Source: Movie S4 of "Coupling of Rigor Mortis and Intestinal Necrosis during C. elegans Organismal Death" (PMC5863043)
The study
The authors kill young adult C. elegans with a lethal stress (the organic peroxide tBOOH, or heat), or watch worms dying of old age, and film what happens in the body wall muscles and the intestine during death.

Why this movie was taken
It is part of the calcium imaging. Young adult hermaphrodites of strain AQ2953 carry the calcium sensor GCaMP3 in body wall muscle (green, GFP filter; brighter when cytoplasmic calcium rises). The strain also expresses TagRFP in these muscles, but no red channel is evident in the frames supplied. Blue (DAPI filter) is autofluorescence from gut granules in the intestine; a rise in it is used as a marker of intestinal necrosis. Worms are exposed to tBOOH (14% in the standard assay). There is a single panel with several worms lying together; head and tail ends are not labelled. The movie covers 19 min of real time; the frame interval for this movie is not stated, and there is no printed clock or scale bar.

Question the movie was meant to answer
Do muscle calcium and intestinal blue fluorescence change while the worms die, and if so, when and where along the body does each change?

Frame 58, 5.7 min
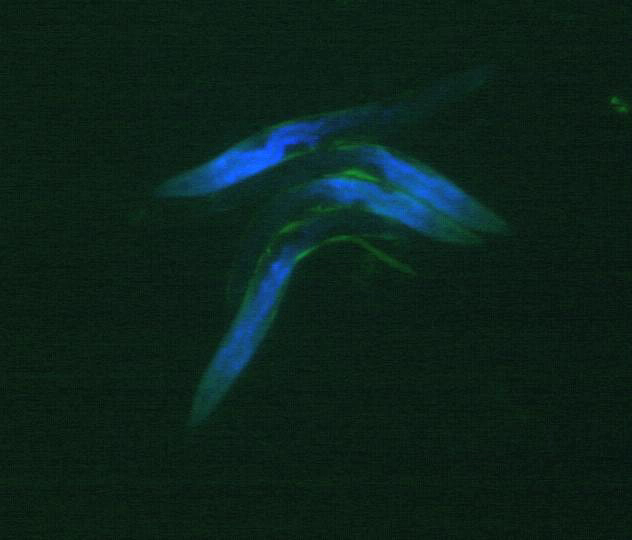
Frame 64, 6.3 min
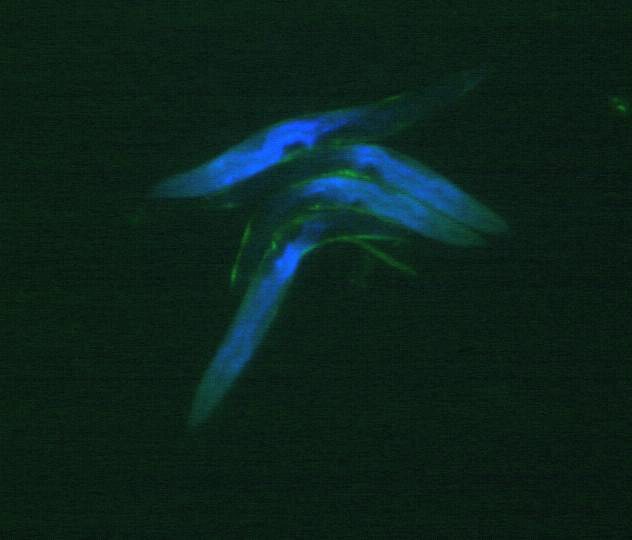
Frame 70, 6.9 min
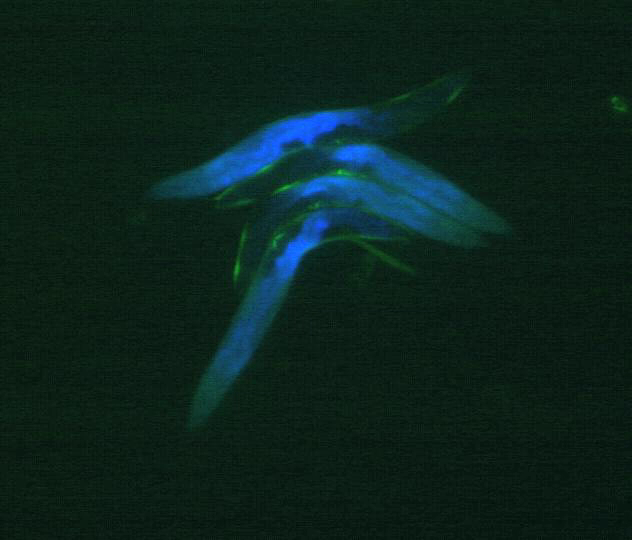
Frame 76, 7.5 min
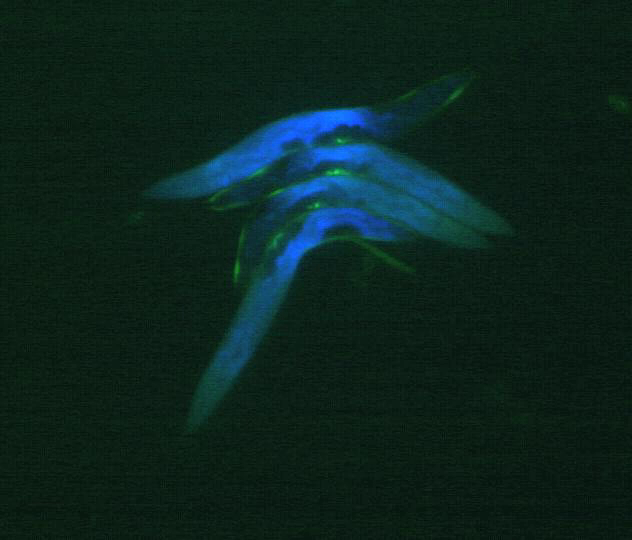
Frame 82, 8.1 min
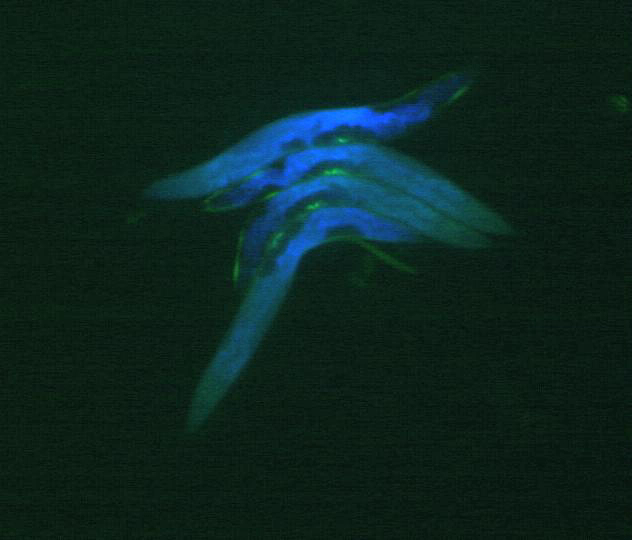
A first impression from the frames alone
Gut necrosis slows or pauses near midbody, then the hind gut lights in a burst. Seen: anterior fronts move steadily, but the upper and inner fronts hardly move from about 6.9 to 7.5 min, the lower slows at its bend around 5.7-6.3, and the outer slows before about 7.2. Hind guts then brighten over long stretches (lower 6.9-7.5, outer 7.8-8.1, upper 7.8-8.1 and on), partly in place. Inference: propagation may change mode at midbody because of weaker gap-junction coupling, the bend or twist of the gut, compression by eggs, or a hind gut that must be primed separately. Notes treat the stalls worm by worm; the shared location is not explained.

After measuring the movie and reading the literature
Death wave slows mid-gut in most worms
In four of five dying worms the blue wave of gut cell death slows to about half speed near or just behind mid-body before it crosses the hind gut at a somewhat higher speed, but a true burst in the hind gut is clear in only one worm.

When these worms are poisoned, gut cells die in a wave marked by blue fluorescence. The first reader thought the wave stalls near mid-body in all four worms and that the hind gut then lights in a burst. Neither holds in all four.

The two tests that would settle the cause, gut calcium with cell nuclei marked and egg-free or gap-junction mutant worms, cannot be run on these files. A third, whether the worms share one slow place, was run and is not significant (p = 0.18 for four worms, 0.26 for five).

The file pads 76 distinct images to 193 frames, so I timed distinct images, about 15 s apart. Along hand-traced midlines the front takes 1.6 to 1.9 times longer per unit length at 55 to 70% of the body than at 20 to 55% in the upper, outer and inner worms. In the lower worm it is faster there, at 0.72. Jittering the traces does not change these signs. The hind gut is then faster than the fore gut in the upper, inner and lower worms; the outer worm is indistinct. Only the lower worm shows a burst, with 70 to 85% of its length lighting within about 0.1 min.

Movie S1, the only other testable movie, shows one worm with the same sequence: about 5 frames per 10% of body, then 19 at 50 to 60%, then about 4 in the hind gut. So slowing is seen in 4 of 5 worms, and slowing followed by a clearly faster hind gut in 3 of 5.

The cause is open. Bending is unlikely, since the nearly straight upper worm slows clearly. Local contraction is a serious rival: the supplement shows large, variable shortening of mid-body and tail in single worms, though whole length hardly changes here. Eggs may compress the gut. Tail muscle calcium rises about two minutes before hind-gut blue in the upper and inner worms, so separate readying of the hind gut is possible, but muscle leads gut everywhere, and worms with defective muscle still show head-to-tail gut waves.

The paper's three mean onset times are nearly evenly spaced, which gives no support for slowing, and its one kymograph does not clearly stall. Coburn and colleagues had already noted second mid-body foci in some adults, so uneven spread is a known kind of behaviour. What remains new is a measured slow stretch in a few worms: modest and testable.

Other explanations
1. Chance irregularity between worms, including secondary mid-body foci (about 25%). For: shared-location test not significant; the lower worm disagrees; Coburn reports a second mid-body focus in some adults. Against: 4 of 5 worms, two movies.
2. Contraction moving gut tissue under the front (about 20%). For: Fig. S1 shows the mid-body and posterior of single worms shortening by about 15-45%, late and variably, and body-fraction coordinates do not remove local shortening. Against: measured whole length changes little (upper 360 to 365 px, frames 70 to 88) and the upper tail tip shows no sustained inward shift. Local strain was not measured.
3. Gonad or eggs compressing or hiding the gut (about 15%). For: the slow zone lies beside dark ventral tissue. Against: the gut is visible there as a dim strip before it brightens. Needs egg-free worms.
4. Weak gap-junction coupling at a mid-gut boundary (about 15%). For: the wave needs INX-16. Against: no cell boundaries visible; does not explain a faster hind gut.
5. Body bend (under 5%): the nearly straight upper worm slows clearly; the sharply bent lower worm does not at 55-70%.
6. Repeated frames, clipping, tracing error or overlap as the whole cause (under 5%): distinct-image timing, three thresholds and midline jitter agree in three worms.

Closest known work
Nearest: PMC3720247 (Coburn 2013; opened by passages). Same: AP blue wave from int1, needing INX-16 and calcium; a second mid-body focus in some adults, so uneven spread is known; a tail burn lights locally without spreading forward. Left as new: a measured slow stretch near 55-70% of body in 4 of 5 worms, with a modestly faster hind gut. Its figures could not be opened. PMC5863043 (source; opened): direction and onset times only. PMC3735983 (opened): same wave, no mid-body delay in the passages read. Seen in search only: PMC12621888 / PMC13675006 (int1 as a distinct gut region), PMC9120479 and PMC9374441 (defecation rhythm), PMC6718543 (population death-fluorescence assay).

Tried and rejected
My first comparison of the hind gut with each worm's mean speed (5 of 5 faster) was dropped: the slow zone itself inflates it; comparison with the fore gut is fairer and weaker. Shared-location permutation test: not significant. Per-pixel arrival map mixes overlapping worms. First timing gave false early arrivals in the outer tail, redone in a check. Pixel front of the upper worm may include the outer worm, not used. Automatic front in mmc3 and automatic vulval spot were unstable. Single-threshold green onsets were confounded in the outer and lower tails and by blue bleed; a check compares both traces.

